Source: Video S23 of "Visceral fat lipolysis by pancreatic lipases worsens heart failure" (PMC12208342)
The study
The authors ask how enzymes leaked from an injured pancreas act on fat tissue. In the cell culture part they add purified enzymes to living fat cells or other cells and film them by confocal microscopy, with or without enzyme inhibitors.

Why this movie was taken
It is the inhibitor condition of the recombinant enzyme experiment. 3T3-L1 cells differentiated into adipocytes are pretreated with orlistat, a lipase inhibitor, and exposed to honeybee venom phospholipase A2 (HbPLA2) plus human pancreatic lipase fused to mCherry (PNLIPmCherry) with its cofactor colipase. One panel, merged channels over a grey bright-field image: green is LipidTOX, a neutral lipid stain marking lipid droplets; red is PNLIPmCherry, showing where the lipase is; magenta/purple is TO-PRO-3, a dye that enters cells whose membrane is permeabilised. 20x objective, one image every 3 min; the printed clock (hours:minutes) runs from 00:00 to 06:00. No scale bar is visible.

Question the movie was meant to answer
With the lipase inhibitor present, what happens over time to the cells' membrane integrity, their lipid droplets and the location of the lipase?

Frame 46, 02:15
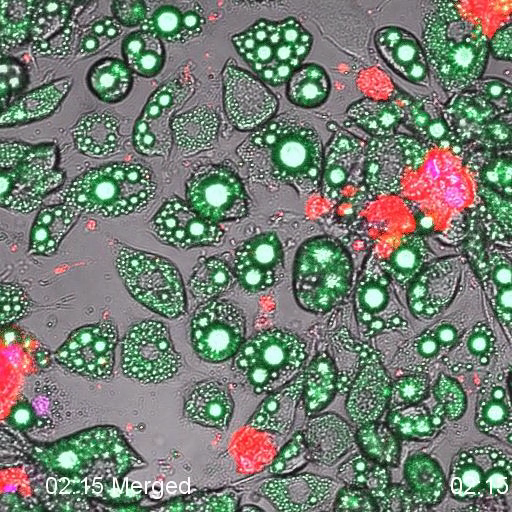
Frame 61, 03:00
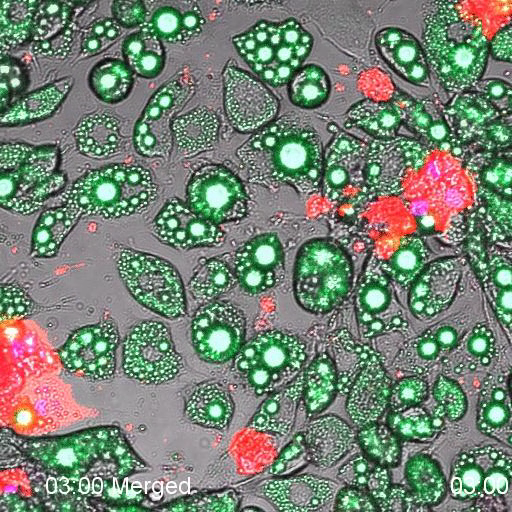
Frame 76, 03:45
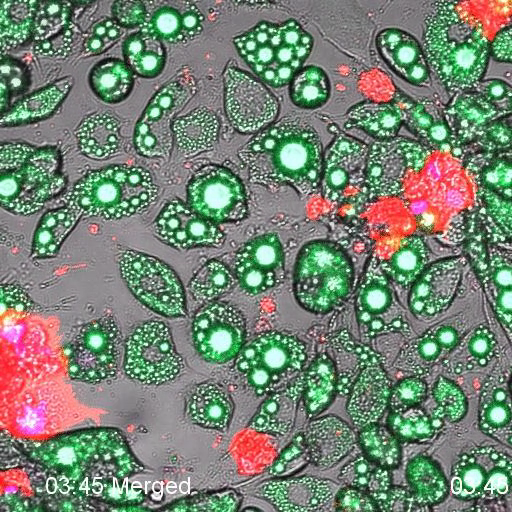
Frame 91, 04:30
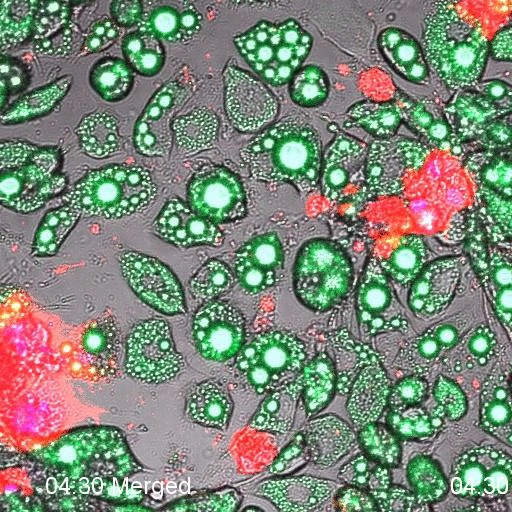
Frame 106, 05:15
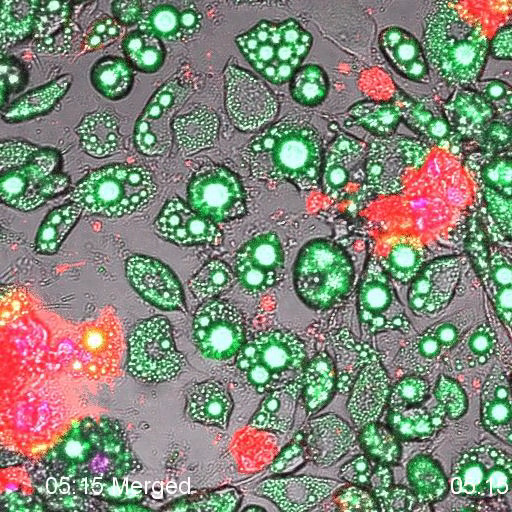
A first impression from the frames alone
Failure passes from cell to touching cell and stops at a narrow gap while the lipase is inhibited. Seen: the loaded body fills with lipase by about 01:54. The loaded adipocyte and flat cell become TO-PRO-3-positive around 02:00, the third adipocyte around 03:42 and the fourth around 04:48 to 05:00. Each borders a cell that has already failed. The adipocyte across a gap of a few micrometres or less stays dye-negative to 06:00, although the third cell's lipase-filled edge faces it for about an hour. All cells share the same medium and HbPLA2, so uniform attack does not easily explain this order. Inference: a short-range agent from dying cells, such as fatty acids, lysophospholipids, membrane-bound enzyme or calcium through junctions, primes the neighbour. With orlistat present this agent may be mostly the phospholipase product.

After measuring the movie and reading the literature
Neighbouring fat cells fail together with lipase present
In the one film with the lipase inhibitor, 5 of 7 dye-marked fat-cell failures followed contact with an already failed cell, and in two films with active lipase neighbouring failures were clustered in time, whereas in one film with phospholipase alone they were late and scattered; the cause of the spread was not tested.

Two limits come first. The formal spatial test in this film, with only seven dye onsets, was inconclusive, and the cause of any spread could not be tested: there is one film per condition and no matched active versus dead lipase movie.

What is seen: in the left-edge group the flat cell and top-left adipocyte take up dye near 02:00, the third cell near 03:42 and the fourth near 04:45-05:05. A second cluster shows onsets at frames 15, 24 and 51. Five of seven onsets followed contact with a failed cell; two started clusters. In the third cell dye comes first, then lipase crosses from the contact side to the far side. The first reader's observation therefore stands, although the margin body and first two cells change almost together.

'Stops at a gap' is accurate as description but rests on one cell watched for about 70 minutes. Contact is not sufficient: 11 to 19 live objects lay close to filled areas at the times sampled, few failed, and neighbours of a static loaded body survived six hours.

Sibling movies add weight. With phospholipase and active lipase, neighbours' dye-entry times were clustered in the recombinant field (p<0.001) and in the extract field at three of four spacings; with phospholipase alone no clustering was detected. An earlier statistic failed even in the recombinant field, so the successful one was chosen second. Filled area grew 8-11 times faster without orlistat at frames 20-80, one film against one. Many separate islands also appeared there, so uneven delivery or patchy susceptibility remains a real rival. The dead-lipase stills look scattered.

My preferred explanation, inferred, is a relay needing phospholipase plus active lipase, slowed by incomplete inhibition. Two of four followed droplets in failing cells vanished and two persisted, while all four in live cells persisted. Movement, focus or red masking could account for the losses, and bulk fatty-acid release with orlistat was low. The paper's 'intact LDs' is thus only partly contradicted.

The paper shows edge-connected lipase in Fig. 7D1 but the passages read do not analyse spread. The nearest opened paper shows contact-dependent spread of ferroptosis. What remains new is narrow: clustered, outward-moving failure in adipocytes under phospholipase plus lipase. Replicate-field mapping with active versus S152G lipase, graded orlistat and fatty-acid-free albumin would decide.

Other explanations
1. First reader's version: mainly phospholipase products, calcium or junctions pass the signal (about 15%). For: lipase inhibitor present, order by contact; bulk NEFA low. Against: phospholipase alone gives late failure with no detected clustering in one field. Not directly tested.
2. Bound lipase protein is needed but not its activity (about 12%). For: lipase enters from the contact side in one measured cell. Against: dead lipase stays in the medium with scattered dye, stills only.
3. Local patches of sick cells, uneven enzyme delivery or edge effects (about 17%). For: few events, group at the frame edge, clumps from frame 4, many separate islands in S18, bodies that never spread. A spatial gradient in delivery would also cluster entry times. Against: stepwise order in two clusters here and directional filling.
4. Chance order in this film (about 6%). Not excluded formally: the seven-event test was inconclusive.
Gap as barrier: separate claim, one cell, about 70 min. Untested; a delayed or resistant cell fits equally well, since touching cells also survive.

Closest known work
Nearest opened: PMC11947162 (passages), ferroptosis spreads to neighbours through closely adjacent membranes, distance- and alpha-catenin-dependent. Same: contact-linked lytic death, clustering of dead cells. Differs: iron and lipid peroxidation, engineered cells, no added lipase.
PMC12208342 (source, opened): same movies; PLA2 damage then lipase entry; no spatial analysis in passages read.
Not opened, abstracts only: PMC11639682 (ferroptotic trigger waves, about 5.5 um/min), PMC13503882 and PMC13440254 (reviews of ferroptotic propagation), PMC13702541 (secretory PLA2 products amplify injury, albumin scavenging).
Left as new: clustered, outward-moving failure in adipocytes with phospholipase plus pancreatic lipase, not detected with phospholipase alone, and slower in the single orlistat film. Searches 22-25, 33, 34 and 39 returned no paper mapping this.

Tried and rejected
Measurements that went against the reading: (a) nucleus-distance ranks for the seven onsets here, inconclusive, combined p invalid. (b) 'Distance to nearest earlier nucleus' gave no clustering in S19 (p 0.995 and 1.0) nor S17 (0.92, 0.81); because it misses the S19 front seen by eye it was replaced after the fact by neighbour time difference, which is therefore a second-choice statistic. (c) S13 lost significance at 45 px (ratio 0.94, p 0.199). (d) No dye-versus-lipase order in S18. (e) Over 70 separate new lipase islands in S18 and 8 here. (f) Stationary loaded bodies with surviving touching cells. (g) Two of four followed droplets persisted. (h) Lipase accumulated on remote cells near (105,35) and (350,500) from about frame 80 without evident dye, so binding does not need a failed neighbour. Limits: peak picking can split a cell (thinned to 15-45 px); S17 failures come mostly in the last 90 min and its field is cropped to 450 px, so its null result is from a different time window.

